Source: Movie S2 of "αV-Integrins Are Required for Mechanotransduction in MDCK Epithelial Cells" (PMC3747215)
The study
The authors use RNA interference to deplete individual integrin subunits (receptors for the extracellular matrix) in MDCK dog kidney epithelial cells, and test what each does in adhesion, spreading and cell-matrix contacts on different matrix coatings.

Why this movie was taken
To follow talin, a protein that binds the cytoplasmic domain of β1-integrins, in live cells on collagen I. All cells stably express GFP-talin-1, shown in greyscale (brighter means more GFP signal). Three panels, labelled in the frames: left, control; middle, αV-integrin knockdown (Itg-alphaV-KD); right, β1-integrin knockdown (Itg-beta1-KD). Cells were trypsinized, seeded in serum-free medium on collagen I-coated glass and left 30–60 minutes before filming. TIRF microscopy, which shows mainly the cell surface next to the glass, 63x oil objective; one frame every 3 minutes for 4.5 hours (clock at upper left, hours:minutes). Scale bar 20 µm in each panel.

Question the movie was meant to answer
Where is GFP-talin in cells on collagen I, how does its distribution change over time, and does this differ between the three cell lines?

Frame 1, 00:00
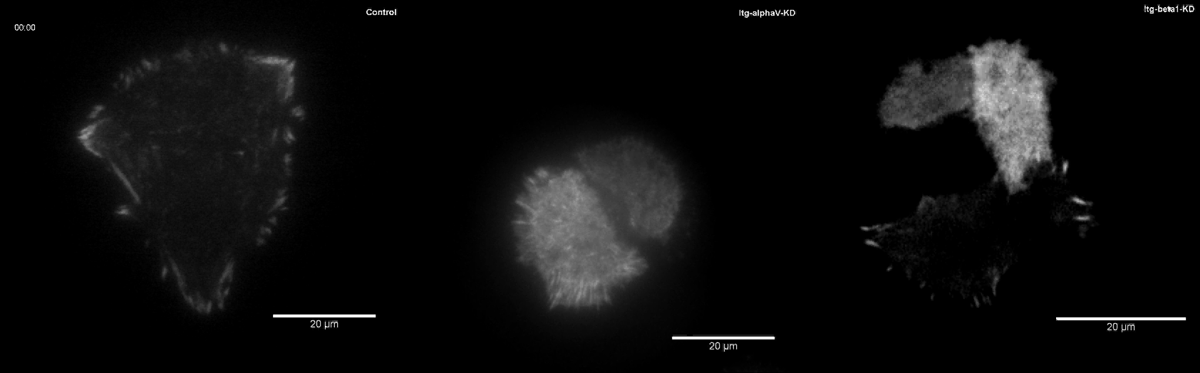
Talin links integrins to actin: its head binds the β-subunit tail and helps switch the receptor on, and its rod binds actin and recruits vinculin under load. MDCK cells hold collagen I mainly through β1-integrins, notably α2β1, whereas αV-integrins chiefly bind RGD ligands such as vitronectin and fibronectin. Filming in serum-free medium limits those ligands, so depleting each subunit tests which receptors organise talin on collagen.

The control cell is already widely spread, and its GFP-talin is gathered into elongated adhesions around the margin, densest at the corners, where actomyosin tension probably converges. Little signal remains beneath its centre. The two touching αV-depleted cells are less spread, but at least the brighter one has built radial talin streaks along its free edge, so assembly on collagen is under way there despite the knockdown.

The β1-depleted group is mixed. Two cells lie close to the glass with talin spread diffusely across the ventral surface and almost no distinct adhesions, so proximity alone has not clustered it. Dimmer neighbouring cell area below them carries bright peripheral adhesions, perhaps from residual β1 or from other integrins. Expression level may also contribute, since abundant unbound GFP-talin can mask small adhesions.

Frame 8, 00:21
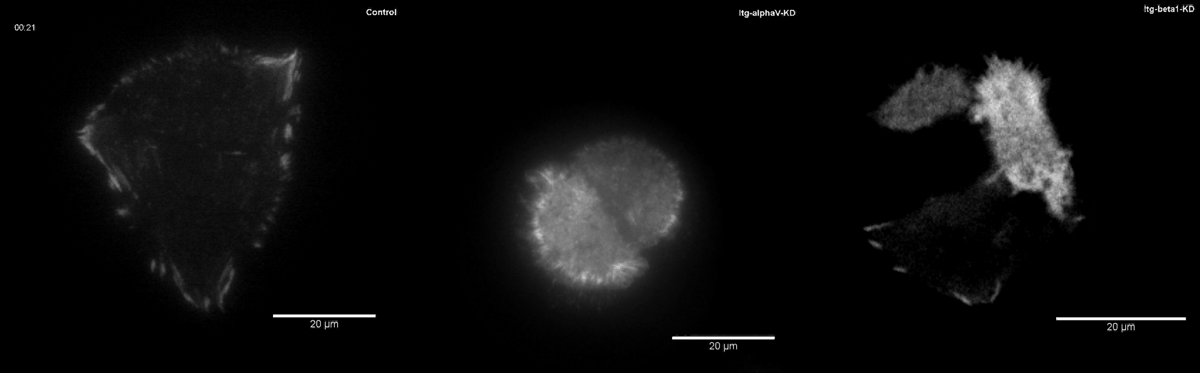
The β1-depleted cells still push their edges out, but mostly without anchoring them. The brightest cell sends a lobe out beside its neighbour within 3–6 minutes, withdraws it by 12, then extends from its opposite lower side. GFP-talin stays diffuse throughout, so actin-driven protrusion is probably intact while talin-rich adhesions fail to hold the new membrane. The dim cell area behaves differently. It loses the adhesions at its far right between about 12 and 21 minutes as the bright cell advances there, yet keeps others at its opposite tip and lower margin. Whether it retracts by itself or is displaced is unclear.

In the αV-depleted pair, the brighter cell draws in its edge and replaces its long radial streaks with a dense rim of short adhesions. Its partner gains a fainter rim, so talin recruitment on collagen continues without normal αV levels. The control cell holds its shape while its peripheral adhesions remodel modestly, consistent with stable, tensioned anchorage.

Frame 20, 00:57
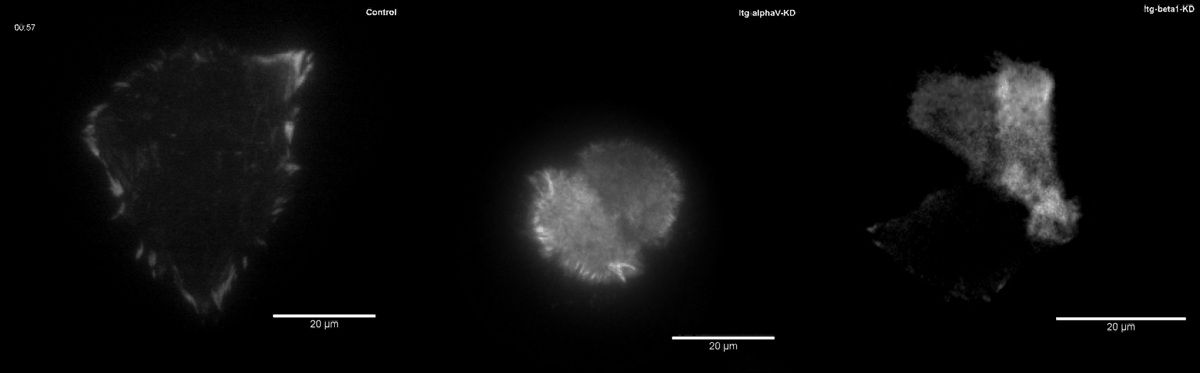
The β1-depleted cells keep cycling between spreading and collapse, so the protrusion machinery works but lasting anchorage does not form. The brightest cell pushes its lower end out by 00:33, shrinks it to ragged strands by 00:39, extends it by 00:45, withdraws by 00:51 and extends again by 00:57. Its paler neighbour contracts into a small, lobed footprint at 00:33, then re-spreads alongside it. GFP-talin stays largely diffuse throughout; brief bright patches probably reflect membrane folding or overlap, not adhesions. The dim cell can still build contacts: talin streaks appear at the corner next to the bright cell's withdrawing end from 00:36, and short ones along its lower margin by 00:48. By 00:57 the tip and lower-margin adhesions have faded markedly while the bright cell's signal hardly changes, so bleaching is an unlikely cause; the contacts form but do not last.

In the αV-depleted pair, the brighter cell consolidates its short rim adhesions into fewer, longer ones near both ends of the cell–cell contact, probably where tension concentrates. Some maturation on collagen therefore proceeds despite the knockdown, yet the cell's footprint shrinks by about a tenth. The control cell slowly advances its strongest corner, with enlarged talin adhesions there, while the opposite corner blunts and draws in: adhesion turnover coupled to gradual shape change.

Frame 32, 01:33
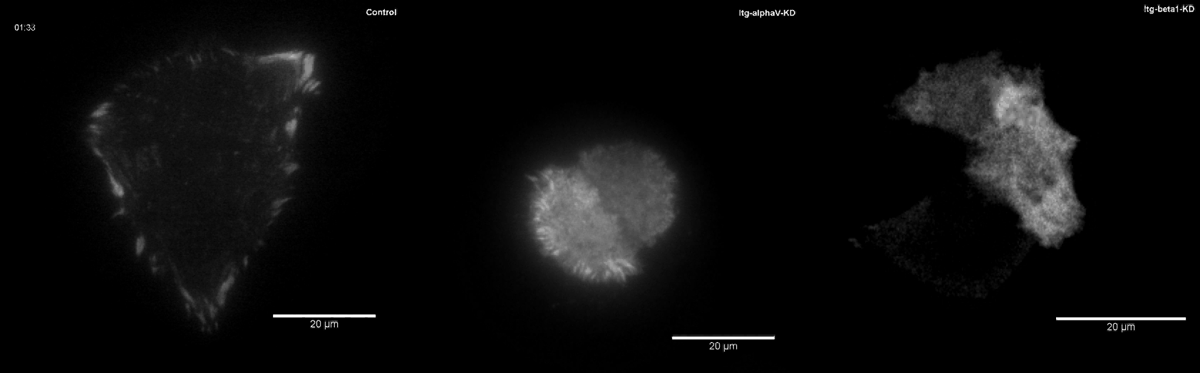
The β1-depleted cells still fail to hold the ground they gain. The brightest cell's far end tapers to a tail by 01:09 and has snapped back into a rounded lobe by 01:15, leaving a thin side spike; it then re-extends over about 12 minutes. Fast recoil after tapering suggests contractility overcoming weak attachment. The dim cell reaches into the vacated space at 01:15, loses it as the bright cell returns, shrinks by 01:27 and re-spreads its opposite tip by 01:33. Its distinct adhesions have largely disappeared apart from a faint spot at that advancing tip, so its margin now moves in and out much as its neighbours' do, though its faint signal could hide small adhesions.

The αV-depleted cell disperses its strongest adhesion clusters into many short radial ones along its free edge, so the earlier consolidation was temporary. Talin assembly continues, but the pair does not spread further.

The control cell pushes its narrow end out by about 3 µm, with elongated talin adhesions following, while its other corners stay anchored: turnover here supports slow, retained advance.

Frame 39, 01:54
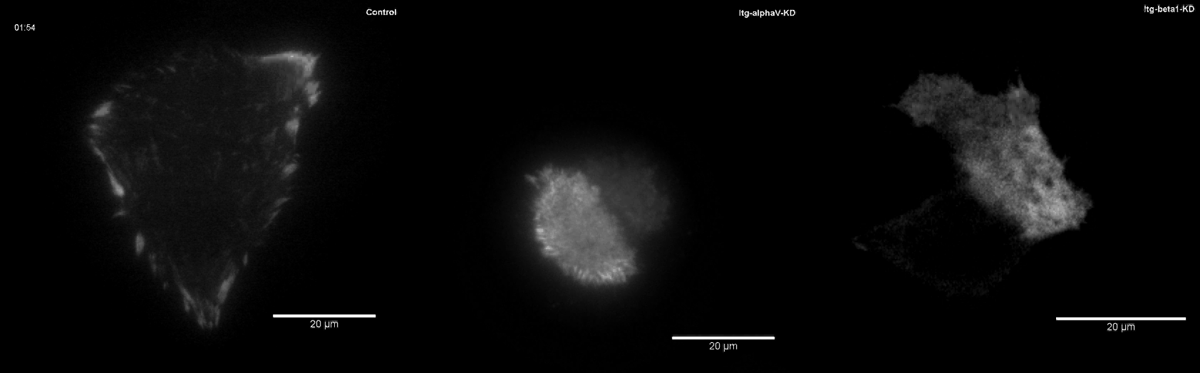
The paler αV-depleted cell is losing close contact with the glass: its GFP-talin begins to dim from about 01:36 and drops sharply between 01:48 and 01:54, to roughly half its earlier level, with its rim adhesions fading too. Its partner stays bright, so bleaching or focus drift is unlikely to explain this. Its ventral membrane is probably lifting out of the TIRF field, perhaps through rounding or partial detachment. The partner keeps its short radial adhesions along the free edge, so talin assembly continues there.

The β1-depleted cells still remodel their margins without clustering talin. The brightest cell's patch at the junction with its neighbour fades by 01:42, fitting transient overlap or folding. Its opposite end broadens by 01:48, bends into a pointed lobe at 01:51 and has lost it by 01:54. The neighbour draws in its outer lobe by 01:48 and re-extends it. The bright cell's main footprint persists, so this is marginal cycling rather than whole-cell collapse.

The control cell keeps its outline and peripheral adhesions, with only local remodelling at its corners.

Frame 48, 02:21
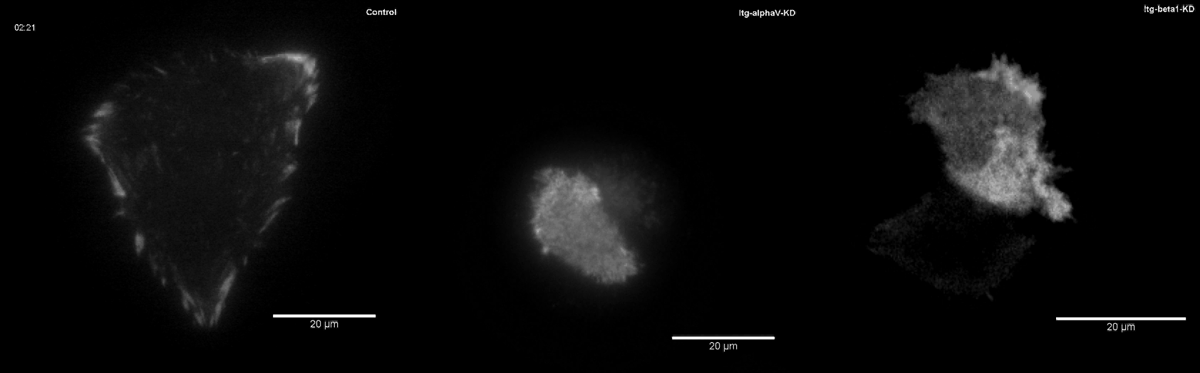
The brighter αV-depleted cell is now taking its adhesions apart. Its radial talin streaks persist until about 02:06, are much reduced by 02:12, and by 02:21 only a few marginal spots remain on an otherwise diffuse footprint. The cell stays close to the glass and gives up only about a tenth of its footprint, so talin has probably left adhesions without wholesale detachment. One exception is a short talin streak on the margin where the partner has lifted away, present from about 01:57 until 02:18: a brief new contact on freed matrix. Lower tension or less active integrin could explain the loss, though slight defocus could hide small adhesions. Its partner remains dim.

In the β1-depleted group, the paler cell withdraws its side lobe by 02:00, then claims ventral area as the brightest cell cycles outward at 02:12 and contracts by 02:18, leaving a ragged tail. A bright patch at the paler cell's far margin, present by 02:03, is joined along the flank to the bright cell by 02:09 and grows into a crescent by 02:18. This favours bright-cell membrane reaching around its neighbour rather than adhesions, though a ruffle is possible. The dim cell draws in its tip.

The control cell retains its anchored outline, with adhesions along one flank lengthening modestly.

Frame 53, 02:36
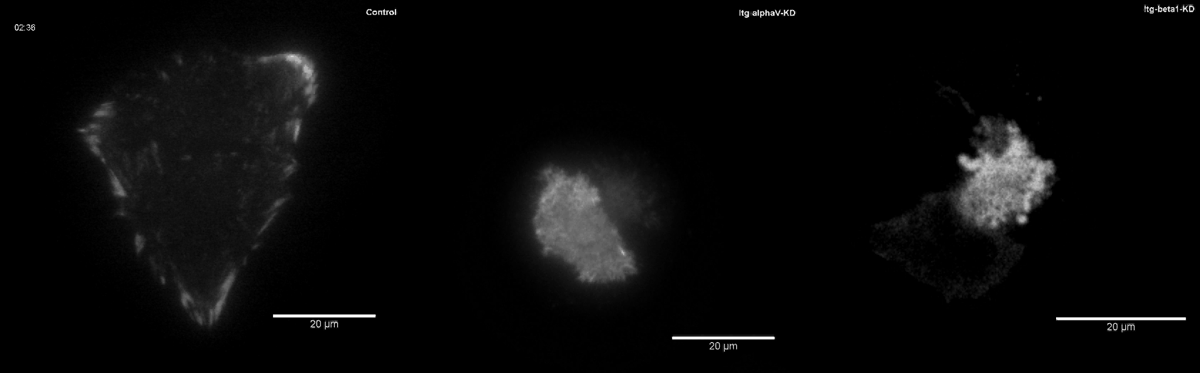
Both upper β1-depleted cells are now losing ground together, rather than trading it. The paler cell withdraws its broad footprint from about 02:24, shrinking to a small remnant by 02:36. It leaves thin, persistent strands and a few specks on the glass, probably retraction fibres and membrane fragments, so some point attachments hold while the cell body pulls away. The brightest cell takes over part of that area until about 02:30, then contracts as well, and rounded bulges line its edge by 02:36. These look like blebs, which would fit high cortical contractility with poor anchorage. GFP-talin stays diffuse throughout, and its brightening may partly reflect membrane gathering. The far-margin crescent shortens and breaks into fragments along the flank by 02:30, as expected if the bright cell is drawing that process back.

The bright αV-depleted cell remains close to the glass with few distinct adhesions; small talin spots beside its partner hint at limited reassembly. The control cell's outline hardly moves. Adhesions at its strongest corner now form a continuous curved band, so that corner has rounded without losing its talin-rich anchorage.

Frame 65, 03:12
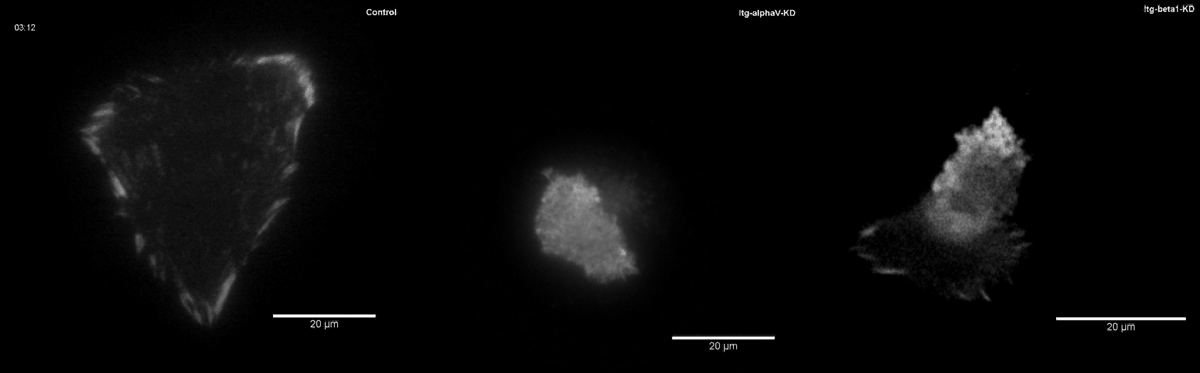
The dim β1-depleted cell is rebuilding adhesions, so its earlier loss was reversible and not simply bleaching. GFP-talin gathers at one tip by 02:54 and in radial streaks around much of its free margin by 03:00. One streak lengthens by 03:12. Its edge becomes spiky as they form, suggesting actomyosin pulling between anchored points. Residual β1 or another collagen-binding or αV-integrin could support this; the movie cannot say which.

The bright cell loses its rounded bulges by 02:42 and extends narrow projections by 02:48, but its talin stays unclustered. An intermediate-brightness zone then expands between its two ends. Its level matches the paler cell's, so this is probably that cell re-spreading beneath the bright one, although local lifting is possible.

The αV-depleted cell remains diffuse and keeps shrinking slowly, with a few talin spots persisting near its dim partner. The control cell stays anchored and turns over small adhesions along its upper free edge. That edge gains no net ground, so these small contacts come and go while the large corner adhesions hold.

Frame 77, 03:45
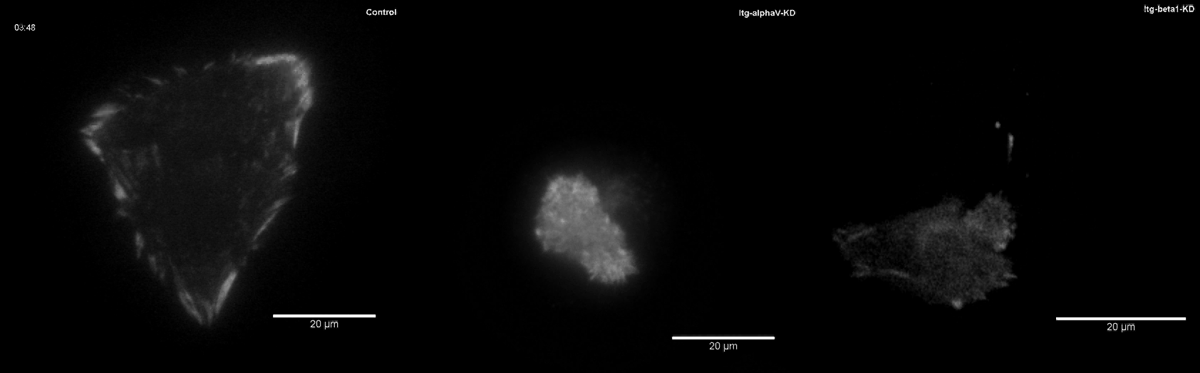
The upper β1-depleted cells abruptly lose close contact with the glass, the clearest failure of anchorage so far. The brightest cell pushes out a side lobe at 03:18, has mostly withdrawn it by 03:24, then spreads down its flank by 03:30 with diffuse GFP-talin. Its edge is ragged by 03:42. By 03:45 its outer end has pulled back to thin strands, and by 03:48 nearly the whole bright footprint is gone except a small lobe beside the dim cell, with a strand and specks where the outer end had been. Contractility probably overcame a few weak attachments, leaving retraction fibres or torn membrane. Diffuse signal beneath the dim cell's centre roughly doubles as this happens, which hints that the bright cell drew up onto its neighbour, although flattening of the dim cell itself would look similar.

The dim cell stays spread, retaining talin streaks at its tip and lower margin. A bright streak holding out a narrow spike of the lower margin from 03:27 later shortens. Its adhesions thus coincide with better-held ground.

The αV-depleted cell becomes more speckled, with short marginal talin clusters at its lower end, suggesting modest reassembly. The control cell keeps small adhesions along its upper edge, which draws back slightly, by less than 1 µm, while its corners hold.

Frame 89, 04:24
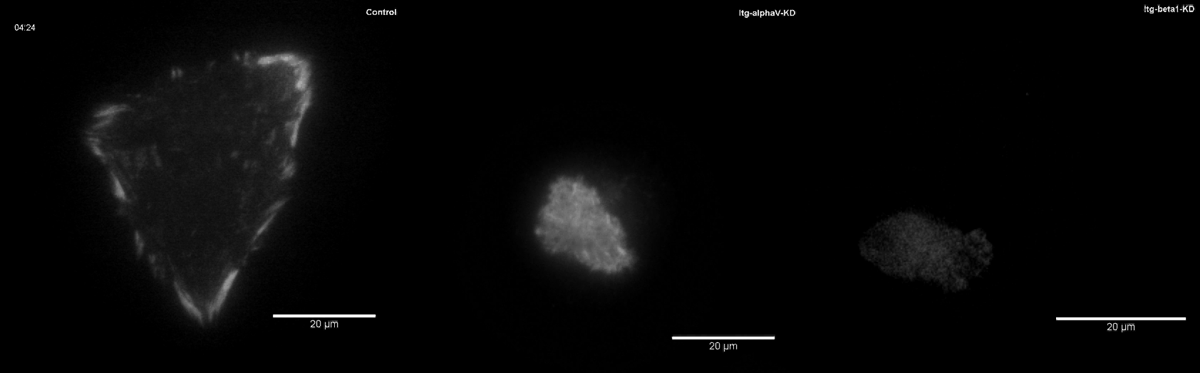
The dim β1-depleted cell now loses its rebuilt adhesions and, soon after, the ground they held. Its talin streaks fade by 03:54 and are gone by 04:00. Both ends reach out with ragged, diffuse margins, but one collapses between 04:06 and 04:12 and the other by 04:24, leaving a small, streak-free footprint. Its adhesions therefore formed but did not last, probably because too little β1 remained to stabilise them.

The strand above it lengthens and brightens, then joins a bright patch at the dim cell's edge at 04:03. It beads by 04:06, stands isolated by 04:12 and has vanished by 04:24. Growth and brightening fit a process of the lifted bright cell that touches the glass again, not inert membrane left behind; it too fails to anchor. The transient diffuse ring and spot within the dim footprint may be that cell pressing down on or beneath its neighbour, so some of the signal there may not be the dim cell's own.

The αV-depleted cell stays speckled and loses roughly another seventh of its footprint: a slow inward creep rather than collapse. The control cell draws one side corner in by about 1 µm and the upper margin next to it by about 2 µm, yet its long adhesions still anchor the other margins.

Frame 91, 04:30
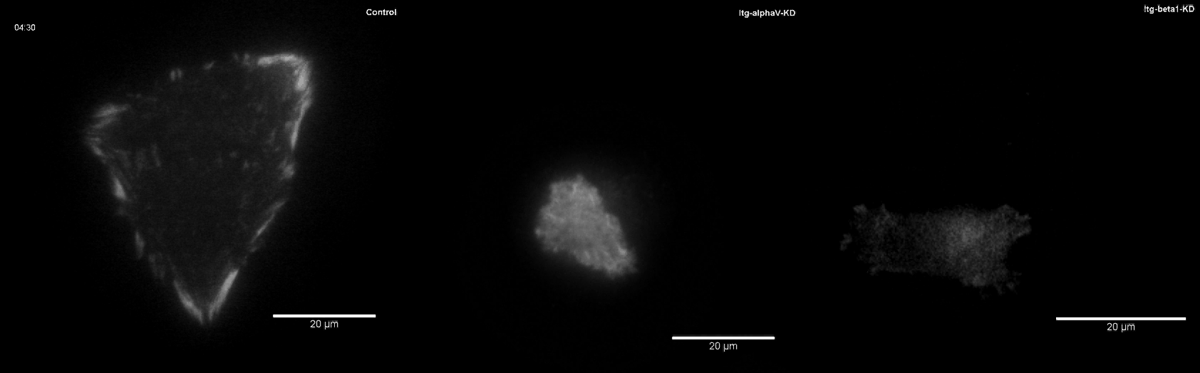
The dim β1-depleted cell is re-spreading without rebuilding adhesions, so its last collapse was another turn of the cycle and its protrusion machinery still works. Its far end draws in slightly by 04:27 as the opposite end advances. Both ends then push out, taking the footprint from about 20 to 29 µm, mostly within the last three minutes. GFP-talin stays diffuse apart from faint, ragged corners that look more like young protrusions than streak-like adhesions. The off-centre brightening at 04:30 is probably membrane pressed closer to the glass, perhaps under the lifted neighbour's weight, or that neighbour's own signal.

The control cell and the compact, speckled αV-depleted cell barely change in these last minutes. Over the whole movie, the control kept talin in long peripheral adhesions and retained most of its outline. The αV-depleted cells could assemble short talin adhesions on collagen but did not keep them, and the cell that stayed on the glass slowly gave up about half its footprint without changing position. The β1-depleted cells formed few and mostly transient adhesions and could not hold ground, consistent with β1 stabilising anchorage. With so few cells, both effects remain uncertain.

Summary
Talin couples ligand-bound integrins to actin, letting contractile force build on the matrix instead of pulling the edge back. The control cell did this throughout: GFP-talin stayed in elongated peripheral adhesions, strongest at the corners, while local turnover reshaped the margin by a few micrometres (00:00–04:30).

The αV-depleted pair assembled talin adhesions but stayed compact. Radial streaks at 00:00 gave way to short rim adhesions, which briefly consolidated by 00:57 and dispersed by 01:33. The paler cell left the TIRF field around 01:54, and its partner lost most distinct adhesions by 02:21, with only modest, speckled reassembly later. That partner's footprint shrank steadily in place, from about 425 to 210 µm².

The β1-depleted cells protruded vigorously but rarely held the new ground. The upper two had mostly diffuse talin, repeatedly spread and withdrew, and lost close glass contact by 03:48. The dim cell turned adhesions over until about 00:57, had lost most by 01:33, rebuilt streaks around 03:00, lost them by 04:00, collapsed, and was re-spreading without streaks at 04:30. Protrusion therefore persisted where anchorage did not.

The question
The movie answers this partly. The distribution differs clearly among the cells shown. Control talin is concentrated in long, persistent peripheral adhesions (00:00, 01:33, 04:30). αV-depleted talin forms mainly short rim adhesions over a diffuse ventral signal (01:33), then becomes largely diffuse with small clusters (02:21, 03:48). β1-depleted talin is mostly diffuse in the upper cells (00:00, 02:21), with transient adhesions in the dim cell (00:00, 03:45) that are absent at 04:30. This supports β1 stabilising talin adhesions on collagen and suggests αV helps them mature or persist. The paper's companion vinculin-GFP movie adds a caution: its β1-depleted cell repeatedly forms adhesions at its tips while changing position, whereas its αV-depleted cell stays compact with few. β1 loss may thus mainly cost holding power, and αV loss the growth of adhesions. One control cell, two αV-depleted cells and three β1-depleted cells, with unequal GFP levels, cannot establish either effect.

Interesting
First, the dim β1-depleted cell rebuilt talin streaks around 03:00 and lost them within an hour. Residual β1, or αV-integrins binding cell-secreted matrix, could support brief assembly. The reversal is clear; the receptor is a guess. β1 and αV staining, αV blockade and RNAi-resistant β1 rescue would test it.

Second, the bright αV-depleted cell lost most distinct adhesions by 02:21 with only about a tenth of its footprint, then shrank slowly for two hours without detaching or moving away. Ventral contact may thus not require large talin adhesions, whereas keeping the cell spread may, perhaps because low tension leaves only small contacts. I am moderately confident, since diffuse signal could hide these. Paxillin imaging, traction-force microscopy and αV re-expression would help.

Third, the β1-depleted cells cycled between protrusion and withdrawal, with bleb-like bulges at 02:36. Contractility may exceed what weak adhesions can bear. The cycling is clear; the mechanism is probable. Mild myosin II inhibition should prolong spreading, and a membrane marker with confocal imaging would separate lifting from retraction and show whether the bright cell climbed onto the dim one after 03:45.

